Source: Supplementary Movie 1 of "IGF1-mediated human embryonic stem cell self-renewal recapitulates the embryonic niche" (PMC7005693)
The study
The authors look at which signalling pathway genes are expressed in the human blastocyst, use this to design a defined culture medium containing Activin and IGF1 without added FGF ("AI medium", on laminin-511), and test human pluripotent stem cells grown in it, including their response to differentiation cues.

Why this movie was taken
It is part of the differentiation tests. Human embryonic stem cells adapted to AI medium were seeded densely on Matrigel and taken through a commercial cardiomyocyte differentiation kit (media A, B and C over 8 days, then maintenance medium up to day 15). One panel of live cells in transmitted light, with no fluorescent marker or colour code; the exact contrast method is not stated for the movie. The cell line, day of filming, frame interval and scale are not stated, and no clock or scale bar is visible in the frames supplied. 267 frames. No untreated control is shown alongside.

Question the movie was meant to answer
What do the cells look like and how do they behave in culture after this protocol?

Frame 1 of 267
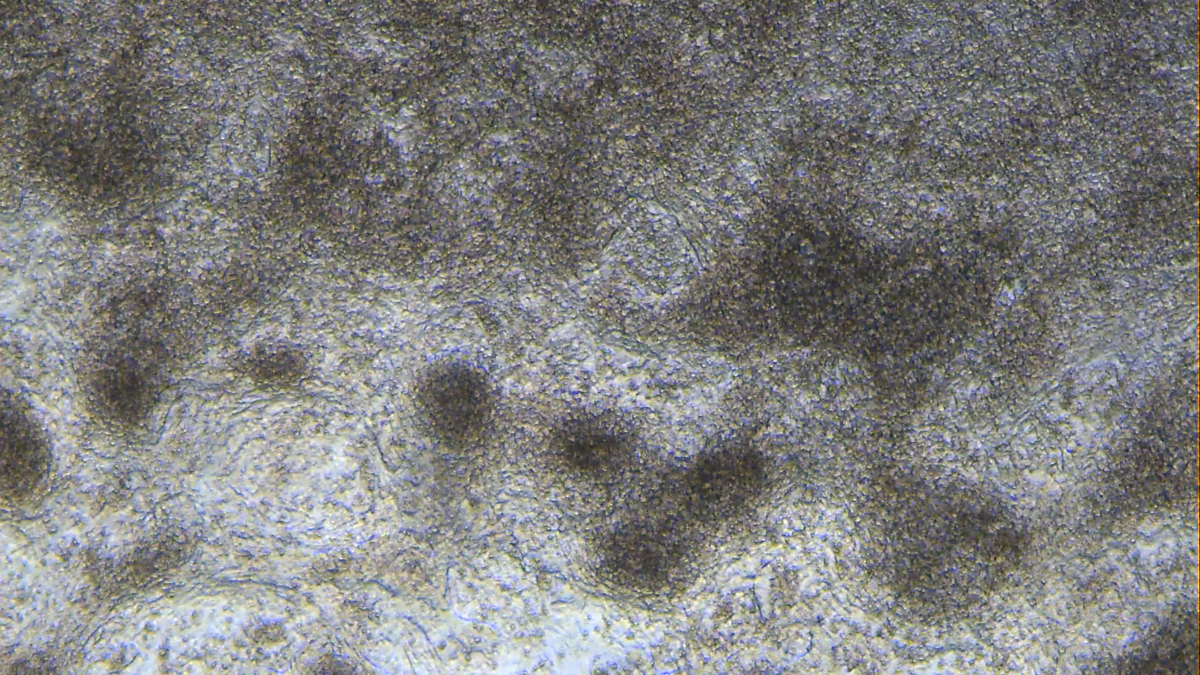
The differentiated stem cells have built a continuous, uneven tissue: thick mounds and ridges that block the transmitted light are joined by thinner, more translucent sheets where fine curved lines suggest elongated cells or matrix fibres aligned around and between the mounds. This relief probably arose because densely seeded cells kept piling up and pulling on one another through their junctions and the matrix, although dense clumps could also include cells that differentiated poorly or died.

Cardiomyocyte protocols generally steer pluripotent cells through mesoderm to cardiac progenitors, typically by switching Wnt signalling on and then off; the kit's exact ingredients are not given here. In cardiomyocytes made this way, spontaneous depolarisation opens calcium channels, calcium released from the sarcoplasmic reticulum engages the sarcomeres, and gap junctions spread the excitation so that connected cells shorten together. Other cells, such as fibroblast-like ones, commonly share these cultures and would be pulled passively.

The movie therefore tests whether cells adapted to AI medium can yield working heart muscle. Without a marker, this still frame establishes a dense, cohesive culture but neither cardiac identity nor contraction. The evidence to look for is repeated, coordinated shortening and relaxation of the tissue, as opposed to drift of the whole field.

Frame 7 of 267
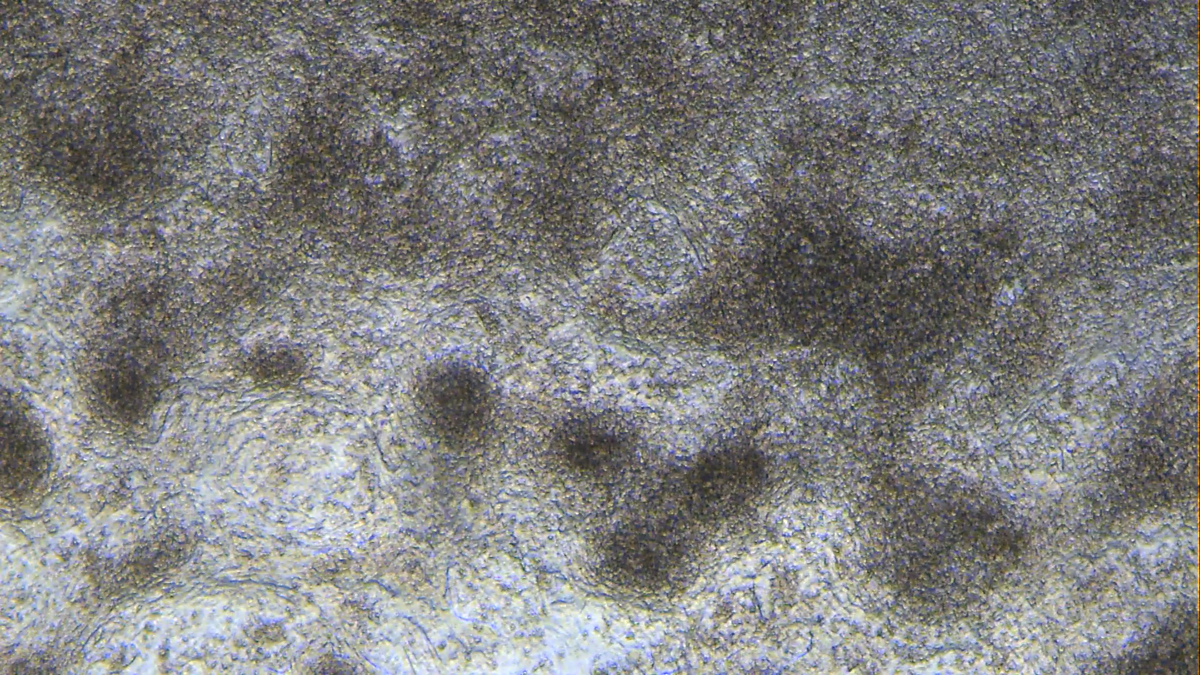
The tissue starts to contract. It lies almost still for five frames, then from frame 6 a movement begins within about a frame in places far apart: the elongated mound, the small mound beside it, the large dense mass and the mound below that mass. By frame 7 the moving areas have covered about 40% of the distance seen at the height of this beat, while the mound at the field's edge has barely moved. The thin sheet below the small mound stays still, so neither a stage shift nor an image refresh explains the movement.

So abrupt a start in many places fits an excitation spreading quickly through electrically coupled cardiomyocytes. In stem-cell-derived cardiomyocytes, calcium entering through L-type channels triggers release from the sarcoplasmic reticulum (PMC3567046), and that calcium lets the sarcomeres shorten. The large dense mass jerks at once and begins to slip back, so its neighbours probably tug it before other parts pull against them. One onset does not yet show a rhythm.

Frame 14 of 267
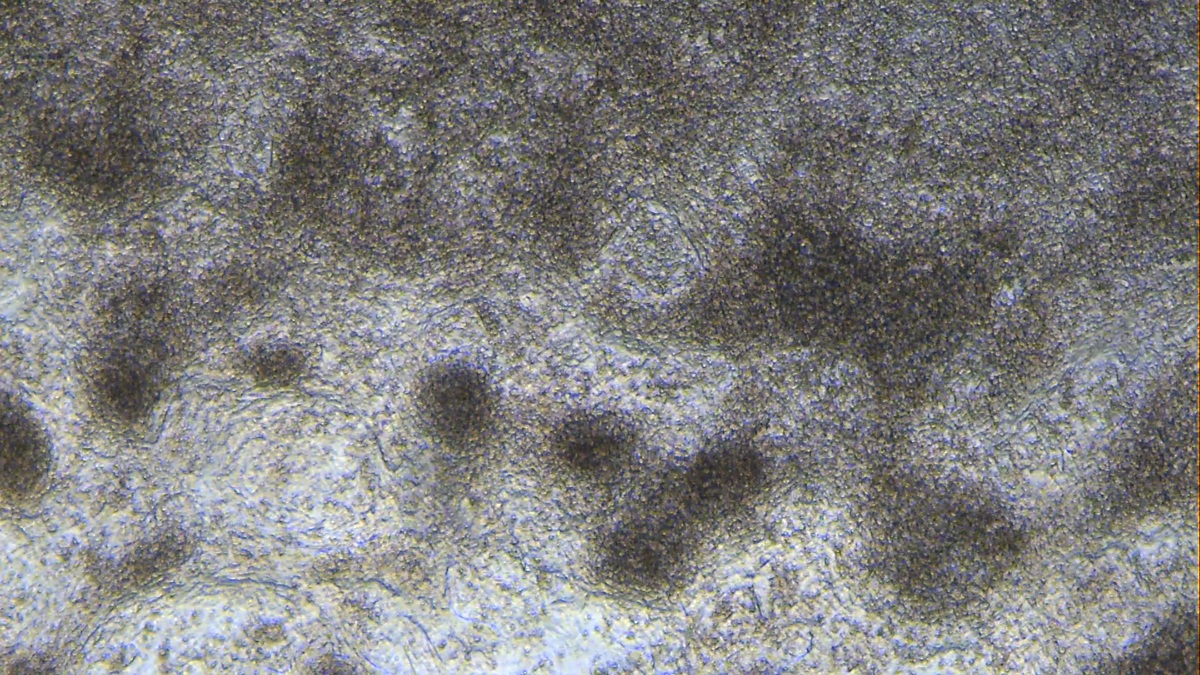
The tissue completes its shortening and reaches peak contraction at about frame 14. The tissue flanking the elongated mound and its small neighbour is drawn inward from both sides, closing a span across the pair by nearly 2%, and the V-shaped fold is pulled along. The round mound, the chain of mounds and the large mound beyond them also contract, each area losing roughly 2–4% of its projected extent. The strip between the round mound and the dense tissue above it widens by about 3%, while the pale sheet below the small mound does not move.

Shortening in some places and stretch between them is what active muscle attached to compliant tissue should produce. The mounds probably hold or adjoin the force-producing cells, and the strips take up the length as passive matrix or weaker cells. The elongated and small mounds also let slightly less light through at the peak, which fits tissue thickening as it shortens. The movement is small, at most about 3% of the elongated mound's width, and therefore easy to miss by eye.

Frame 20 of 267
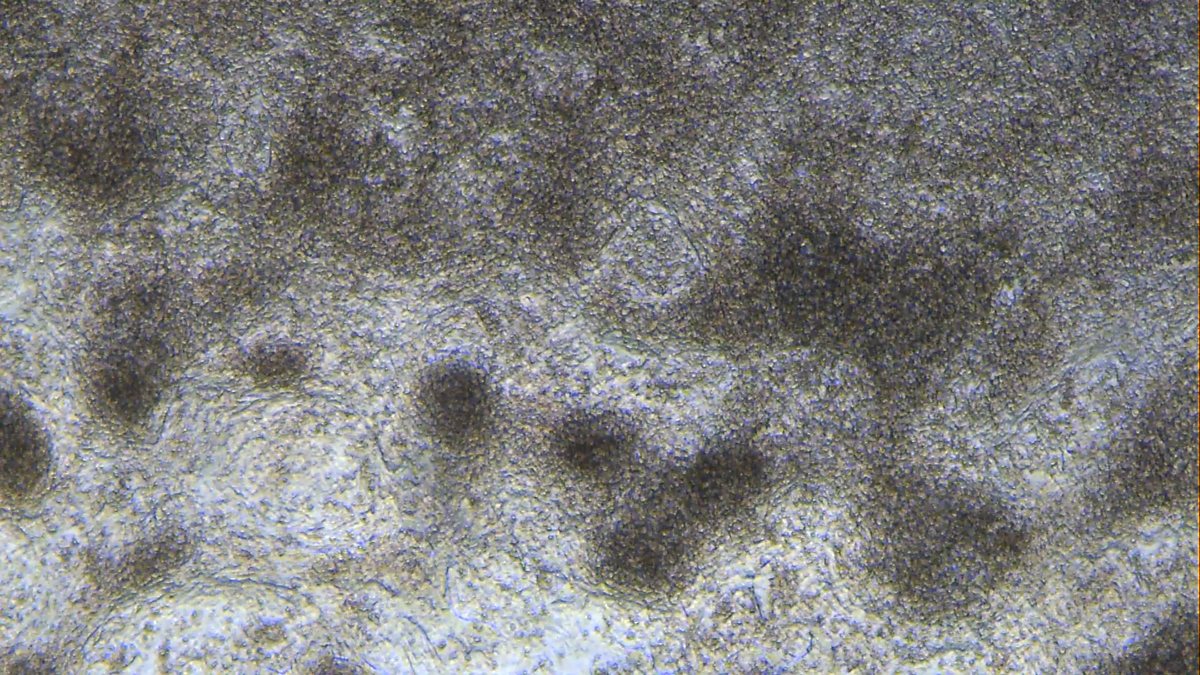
The tissue holds its contraction for a frame or two and then begins to relax. By frame 20 the moving areas have returned a little over 40% of the way: tissue that had been drawn inward toward the elongated and small mounds slides back outward, and the folds between them follow. The pale sheet below remains unmoved.

Relaxation is gentler than shortening. The tissue went from first movement to near full contraction in about five frames, whereas its return is still incomplete five frames after it began. That asymmetry is typical of heart muscle, in which calcium is released suddenly but has to be pumped back into the sarcoplasmic reticulum or out of the cell before cross-bridges stop cycling. Elastic recoil of stretched matrix and passive neighbours probably supplies much of the return. Nothing here reports calcium, so the mechanism comes from other work, but the directed pull followed by return is visible.

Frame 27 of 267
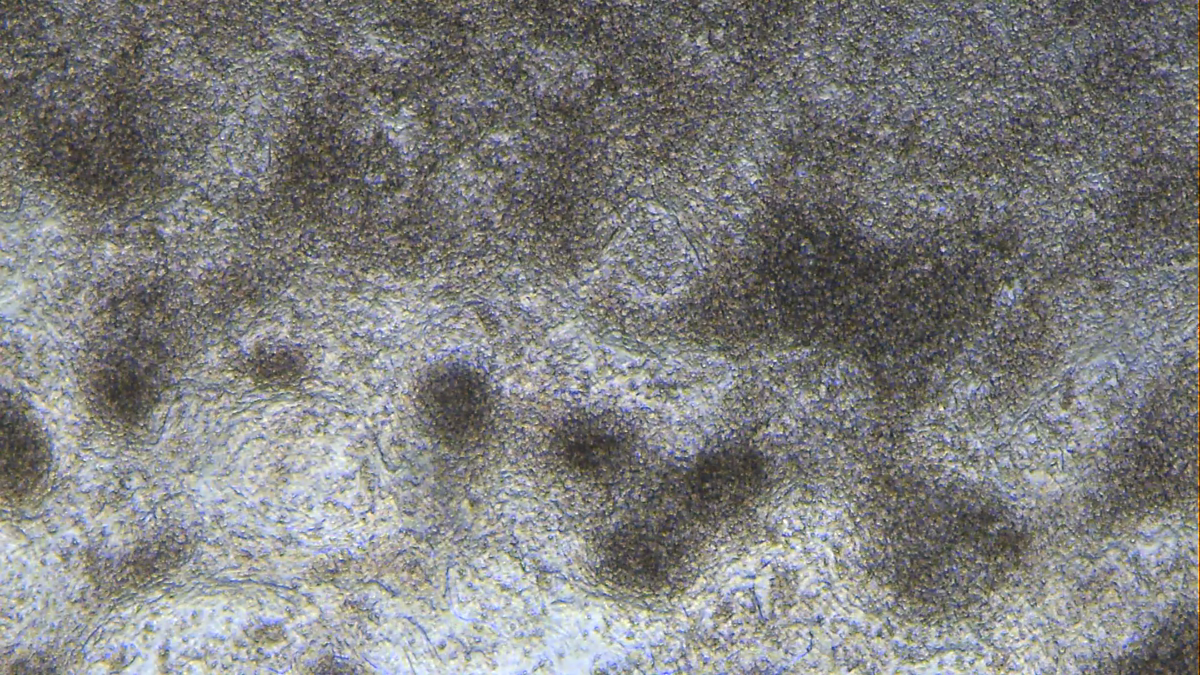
The tissue relaxes almost completely, closing its first full cycle. By frame 27 less than a tenth of the displacement remains, and the elongated mound, its small neighbour, the round mound and the curved folds lie almost where they were before the contraction. The return slows as it nears the resting position.

The cells have thus shortened and recovered without permanent compaction or tearing, so the junctions and matrix behave elastically over a beat. From near full contraction to near rest takes about nine frames, roughly twice the time of shortening, probably because calcium removal and detachment of cross-bridges are slower than activation. A focus change or image refresh would not carry tissue on opposite sides of a mound toward each other and then back. This is a genuine twitch of contractile cells. A heart-muscle identity is now likely given the protocol, but one cycle cannot establish a spontaneous rhythm.

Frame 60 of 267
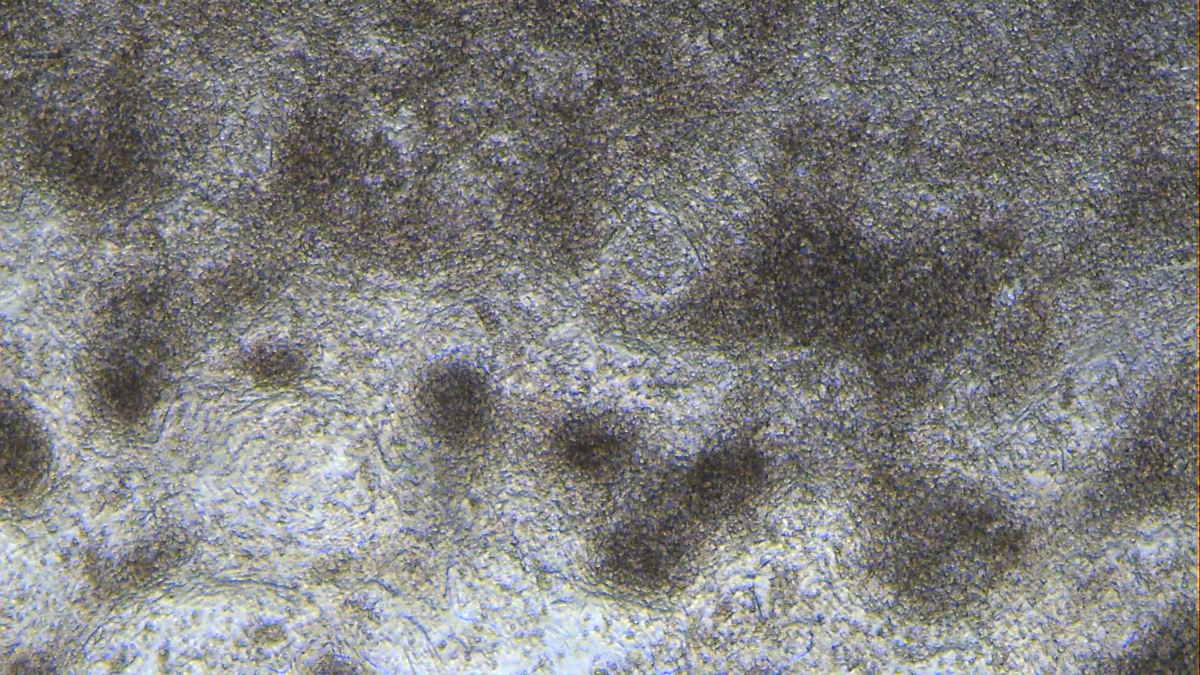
The tissue beats again: it rests until about frame 31, contracts to a second peak near frame 40, relaxes by about frame 53, and begins a third contraction at frame 57. At frame 60 it is already about two thirds of the way to full shortening. The elongated and small mounds, the round mound and the chain of mounds repeat the same directed movements to nearly the same extent, whereas the pale sheet stays still.

Three onsets about 26 frames apart show a repeating rhythm. No stimulus is described, so pacemaker-like cells in the culture are probably depolarising spontaneously and triggering the others through gap junctions. The tissue spends about half of each cycle more than half contracted and has only a short rest, which is long for a brief twitch but reasonable for immature heart cells. Without the frame interval, the rhythm cannot be turned into beats per minute.

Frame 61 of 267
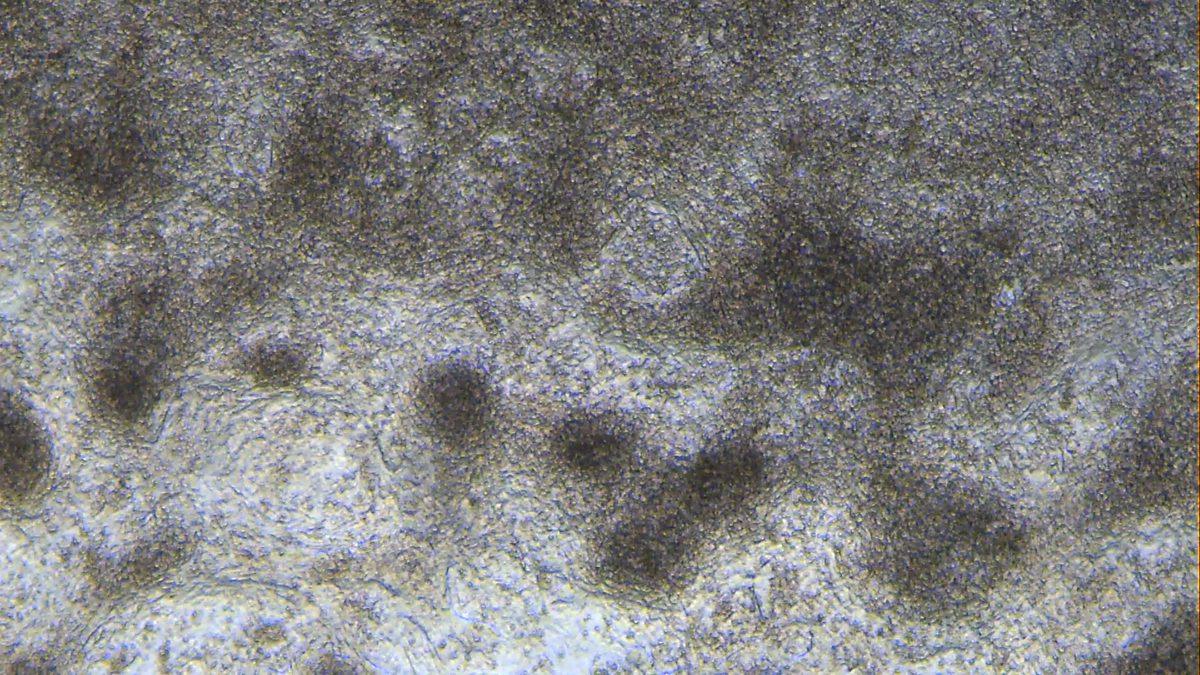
The tissue is in the rapid shortening phase of its third beat, and even this single step shows movement: the moving areas go from about 69% to 84% of full contraction. Tissue beside the elongated mound is drawn further inward, and that between it and the small mound shifts further the same way as before. The mound at the field's edge roughly doubles its displacement from rest, because it is running about two frames behind. Fine texture also sharpens across the whole field, but that is an image refresh and does not account for the directed movement.

The edge mound's delay suggests that excitation or its mechanical consequence reaches it later. Slower conduction through a poorly coupled bridge could do this, as could a slack link that has to be tightened before it pulls. In other sheets of stem-cell-derived cardiomyocytes, excitation spreads from one region, but the order in which parts contract does not always follow it (PMC7511828), so motion alone cannot locate the pacemaker.

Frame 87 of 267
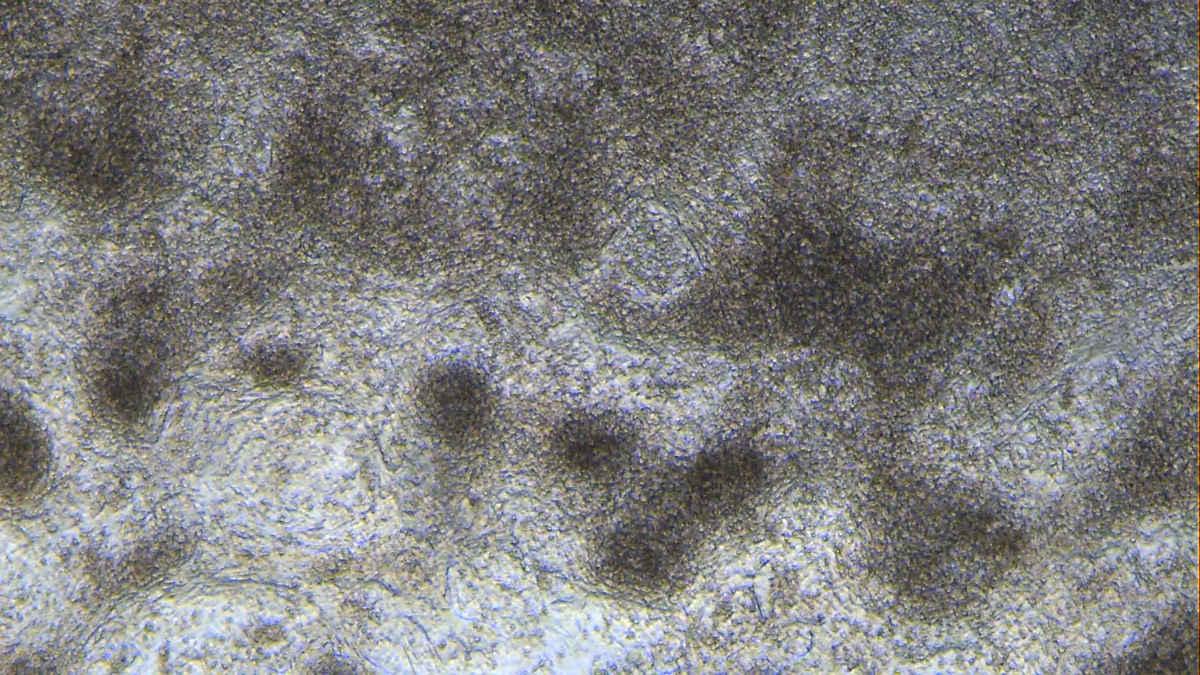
The tissue finishes its third beat and starts a fourth. It reaches full contraction at about frame 66, relaxes to its resting position by about frame 80, and shortens again from frame 83. By frame 87 it is about five sixths of the way to the next peak, close to the state it had at frame 61, so these two frames look alike although a whole cycle of relaxation and re-contraction separates them.

The greater density of the elongated mound near frame 87, compared with its resting state, fits tissue that has drawn together and thickened, letting less light through. The timing also fits the established rhythm, with this onset about 26 frames after the last. Repetition to the same extent suggests that the same cells are recruited on each beat and that calcium stores refill enough between beats to support it, although neither is measured here.

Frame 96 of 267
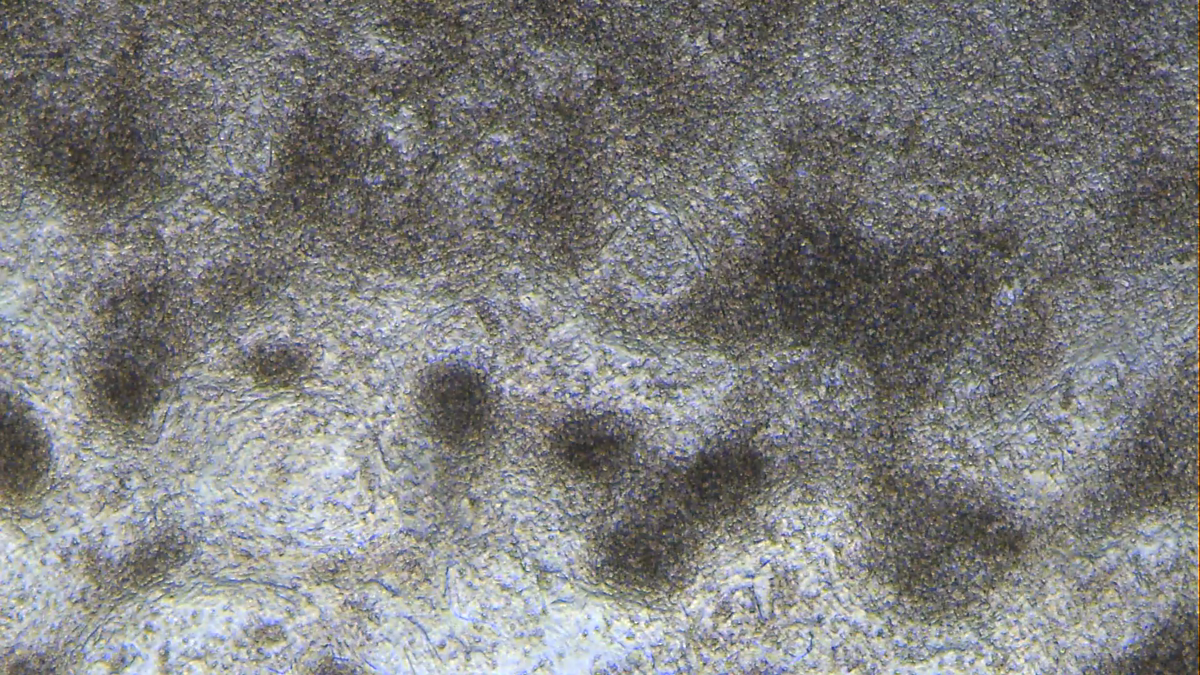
The tissue passes through the peak of its fourth beat, at about frame 91, and begins to relax. By frame 96 the moving areas retain about 70% of their displacement, but they do not let go together: the elongated mound has come roughly 40% of the way back while the mound at the field's edge still holds about 90% of its pull. Tissue between the elongated and small mounds is intermediate.

Relaxation is therefore staggered across the culture. The edge mound also starts late, so a delay in excitation accounts for part of this, and regional differences in action potential length, calcium removal or passive stiffness may add to it. As one part relaxes while another still pulls, the tissue between them is stretched, which would waste some of the force in working muscle. The folds that become more distinct during this stretch are being displaced by the beat as well as affected by an image refresh.

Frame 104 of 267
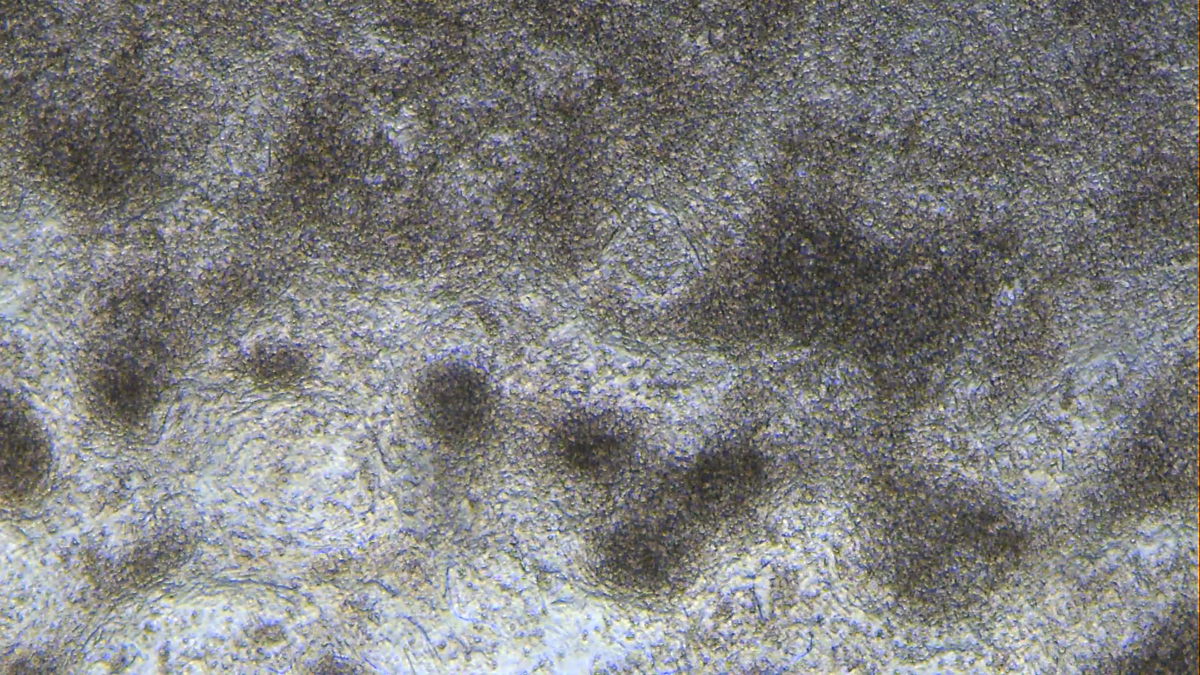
The tissue completes the relaxation of its fourth beat. The remaining displacement falls from about 70% at frame 96 to about 11% at frame 104. The tissue flanking the elongated and small mounds slides back outward, the folds beside them return to their resting course, and the late edge mound catches up.

Most of the recovery happens in these few frames and the last part is slow. In cardiomyocytes, falling calcium frees the sarcomeres, and the energy stored in stretched matrix and neighbouring cells then restores the length. A long tail fits the remaining calcium being cleared slowly, viscous drag in the thick tissue, or the staggered relaxation of different mounds. The movie cannot separate these. The curved folds under the small mound lie at the boundary between the moving ridge and the still pale sheet, which makes them a sensitive place to see the end of each beat.

